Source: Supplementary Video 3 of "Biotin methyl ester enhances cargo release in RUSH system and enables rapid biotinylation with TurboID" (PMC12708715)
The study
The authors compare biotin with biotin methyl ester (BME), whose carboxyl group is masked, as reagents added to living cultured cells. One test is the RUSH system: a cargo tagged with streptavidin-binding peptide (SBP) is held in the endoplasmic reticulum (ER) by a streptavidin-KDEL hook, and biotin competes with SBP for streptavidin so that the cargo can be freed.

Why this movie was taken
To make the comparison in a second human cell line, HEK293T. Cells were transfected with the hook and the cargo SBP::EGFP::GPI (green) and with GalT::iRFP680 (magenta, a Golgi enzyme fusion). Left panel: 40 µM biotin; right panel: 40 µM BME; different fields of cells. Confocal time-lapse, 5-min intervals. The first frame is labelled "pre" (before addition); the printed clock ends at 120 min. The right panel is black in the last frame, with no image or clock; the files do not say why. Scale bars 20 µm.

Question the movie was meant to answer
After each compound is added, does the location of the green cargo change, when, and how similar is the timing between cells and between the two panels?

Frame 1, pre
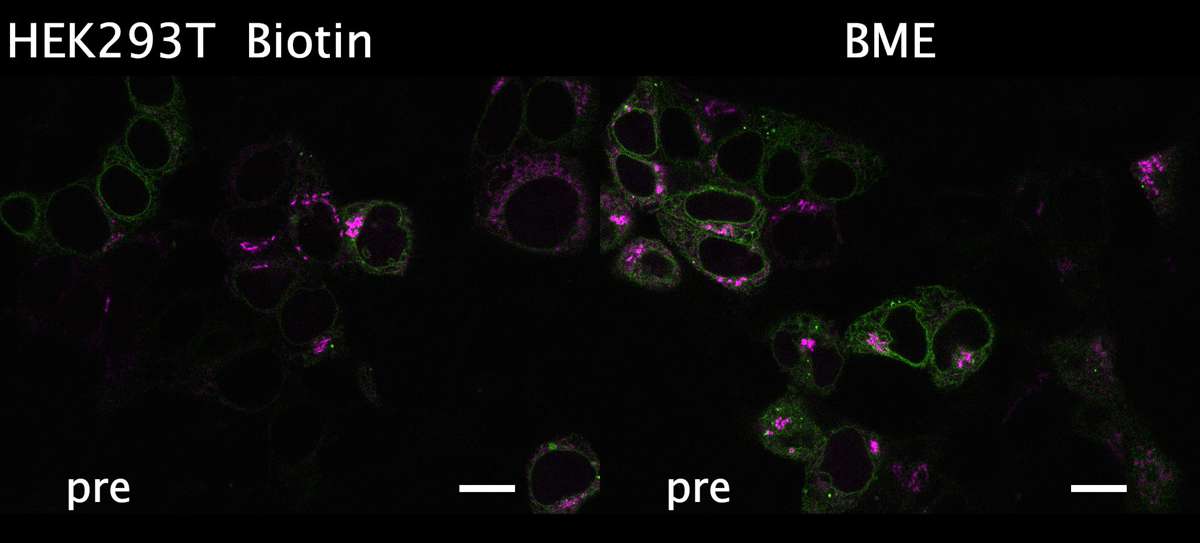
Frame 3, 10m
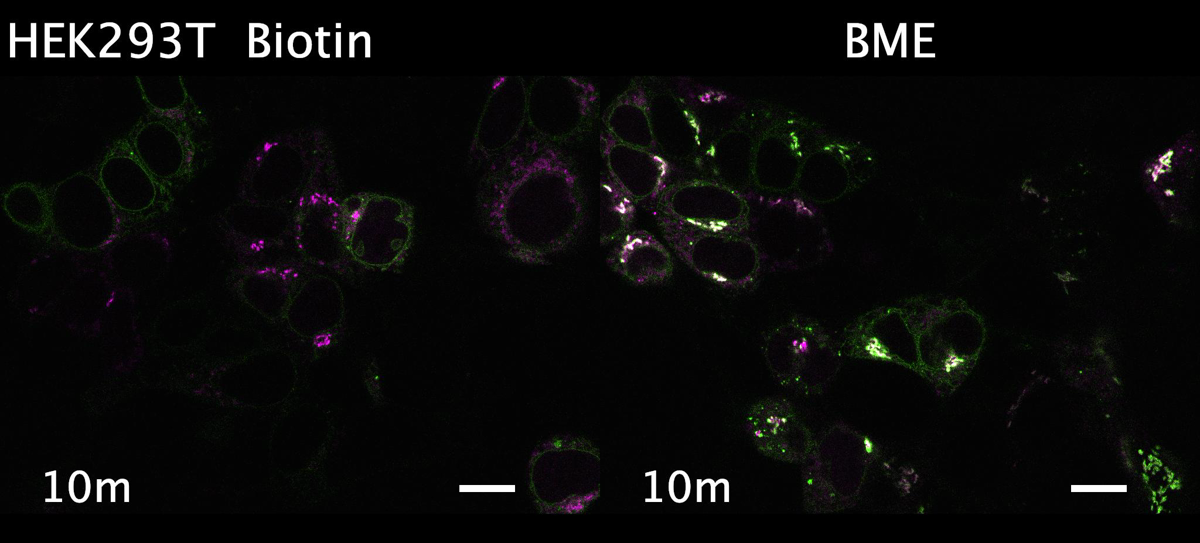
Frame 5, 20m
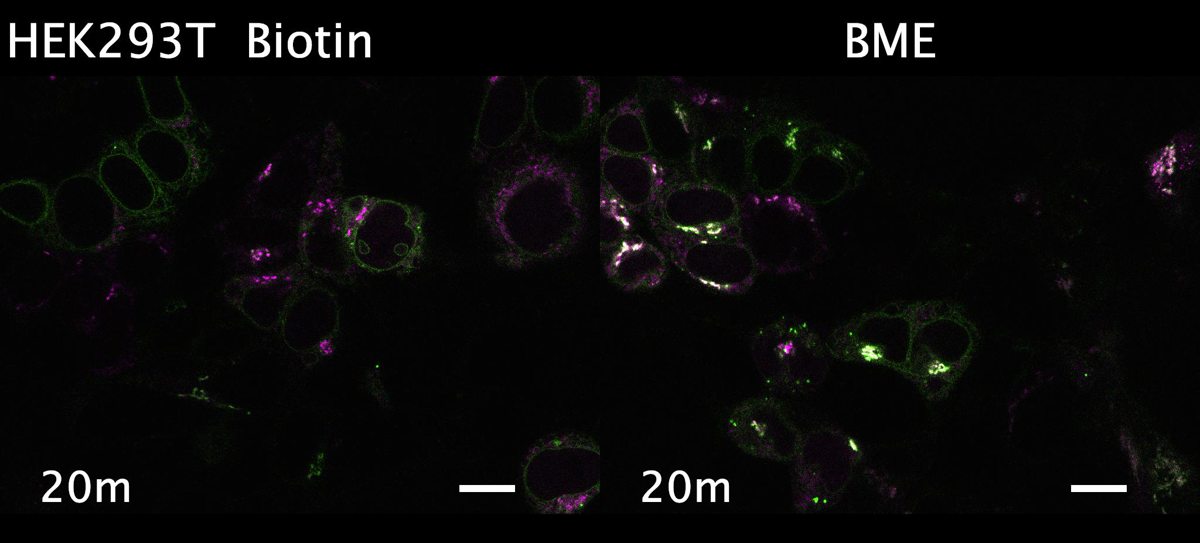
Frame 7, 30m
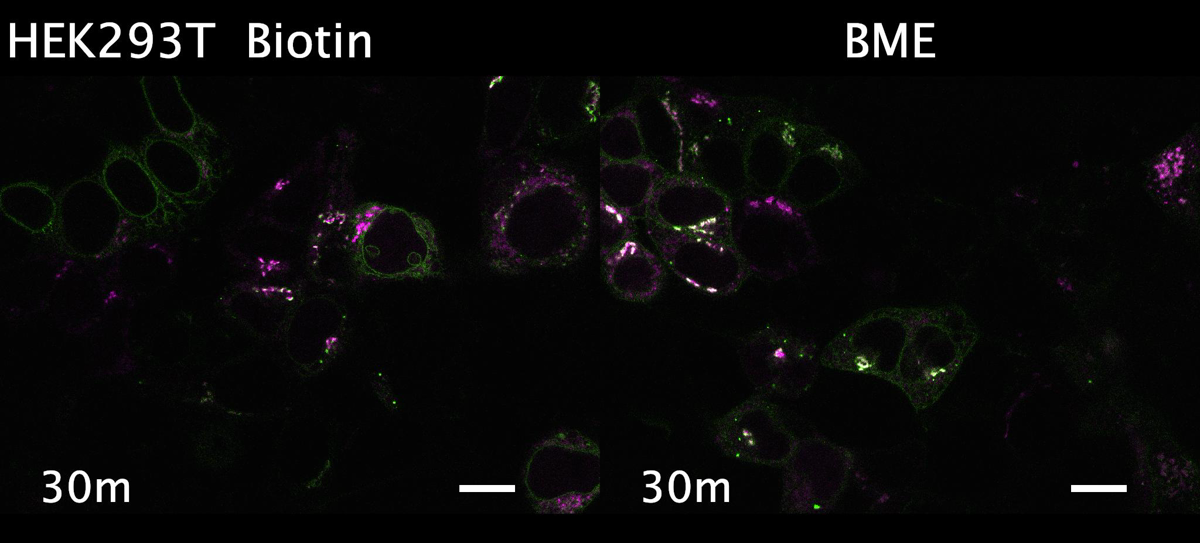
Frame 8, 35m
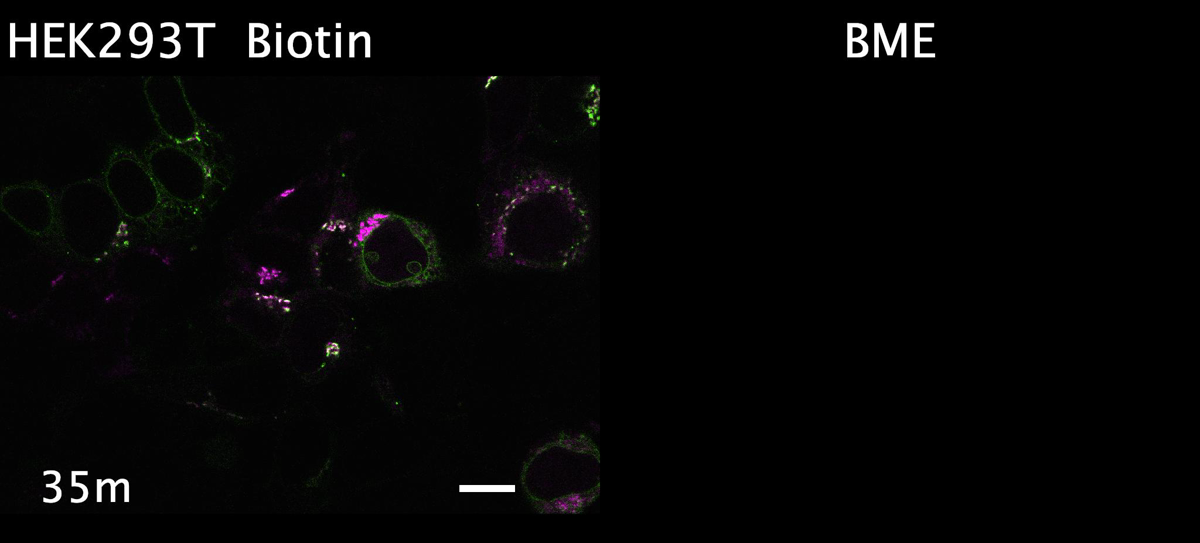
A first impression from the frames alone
Biotin release onset is ordered by starting ER cargo, like a titration endpoint in each cell. Seen: release begins at about 15 min in the faintest cells, 30 min in central cells, 35 min in the upper cluster, 60-65 min in the lower-edge cell and 75-80 min in the brightest cell. My earlier notes give a rank correlation near 0.95 over 15 cells. Each cell switches within one or two frames after a long flat wait. Inference: if cargo level tracks hook level, slowly entering biotin fills spare streptavidin sites first, and cargo escapes only near saturation. Onset time would then report hook load divided by biotin influx, making RUSH a possible single-cell uptake meter. Hook level is not imaged, so this cause is a guess.

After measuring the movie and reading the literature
Cells loaded with more cargo release it later
After biotin is added, human cells holding little trapped cargo release it within about 15 minutes while the fullest of 16 cells waits about 75, probably because slowly entering biotin must first fill the trap; the authors had already published this pattern and give the same explanation.

In the RUSH assay cargo waits in the endoplasmic reticulum, tied to a streptavidin hook, until biotin displaces it. The first reader saw that in HEK293T cells the wait after biotin follows how much cargo a cell holds. That holds up. I measured the green nuclear envelope before biotin and the first lasting rise of Golgi-like puncta in 16 cells. The faintest start at 15 min, middling ones at 20-30, the upper cluster at 30-35, the lower-edge cell at 60 and the brightest at 75-80. Of 99 pairs that differ in onset, 96 are in level order; the rank correlation is 0.93. Release is abrupt: half height within 5 min of onset in 14 of 14 usable traces.

It repeats in two HeLa fields (10 and 13 cells, 0.93 and 0.89), but not cleanly in MDCK, where one of the brighter cells releases before two dimmer ones. With the permeant ester BME, 11 of 12 HEK293T boxes rise at the first frame, so bright cells are not slow exporters.

The cause is not tested here: neither hook nor biotin was imaged. The likeliest account is that slowly imported biotin must first fill the hook. Hook and cargo share one bicistronic plasmid. Blocking the biotin transporter with pantothenate delays release: of HeLa cells in one middle range of level, 6 of 6 release by 50 min without the block and 1 of 7 by 90 min with it, though these are different fields. But this test also cuts against a strict titration. Of five cells that release under the block, the later three run opposite to their level; the order survives only in that all seven non-releasers are brighter. In HEK293T too, the lower-edge cell waits 25-30 min longer than cells of equal level, and the paper's 10 and 40 uM PBS doses do not rank as titration predicts. Uptake or cargo-to-hook ratio must also vary between cells.

None of this is new in essence. The Introduction says that cells with more cargo and hook release later because biotin must occupy most binding sites first; Fig. 5a repeats it; Supplementary Figs S1c and S2 mark onset in these fields, dim cells first. The group's 2024 paper plots cargo level against time to peak in HeLa. What is left is a set of numbers for one HEK293T field, and an uptake-meter idea that these data do not establish.

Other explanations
(1) Cell-to-cell biotin uptake as the main cause, expression only a correlate: about 14%, and a likely contributor; fits R against A/B/E, MDCK and the mixed order of pantothenate releasers; does not predict the level order in HEK293T and HeLa unless uptake falls with expression. (2) Local delivery of biotin: about 2%; the central group spans 15 to 75-80 min in level order, though without I that rests on 5 cells at p 0.05. (3) Overloaded export or ER stress in bright cells: about 3%; bright BME cells form puncta by 5 min. (4) Bright ER hiding early puncta: may delay calls by a frame, not 40-60 min; cell I's envelope stays at 41-54 to 75 min and falls at 80-85. (5) Scaling, focus, splices: under 1%.

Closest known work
PMC11811055 (RudLOV, EMBO Rep 2024; opened by keyword), same group: HeLa cells with high cargo expression tend to export later after biotin; Fig. EV1B plots relative cargo level by time to peak and EV1 is titled 'Delay of cargo movement in cells with high hook/cargo expression'. Same: order by expression. Differs: VSVG cargo, 100 uM biotin, HeLa, peak not onset; I read legend and text, not the image. PMC12708715 (source, opened): same pattern and mechanism in words. PMC12550436 (opened by keyword): says only that timing varies between cells. PMC6175952, PMC6787181 (abstracts only): excess hook, nothing on timing. Left as new: numbers for one HEK293T field.

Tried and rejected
Automatic onset gave J 15 min (spill from G) and I 85 min (box drifted); re-tracked I is 75-80. My first draft said pantothenate 'leaves the order'; closer viewing put the level-8.9 cell at 80 min, so that is withdrawn. It also said MDCK agrees and that one cell there never releases; measured, that cell releases at 80-85 and another breaks the order. 'All BME cells at 5 min' is now 11 of 12 boxes. A line through the origin is not shown: intercept 7 min, slope 1.33 with R and I, 0.74 without. First script failed on an import.

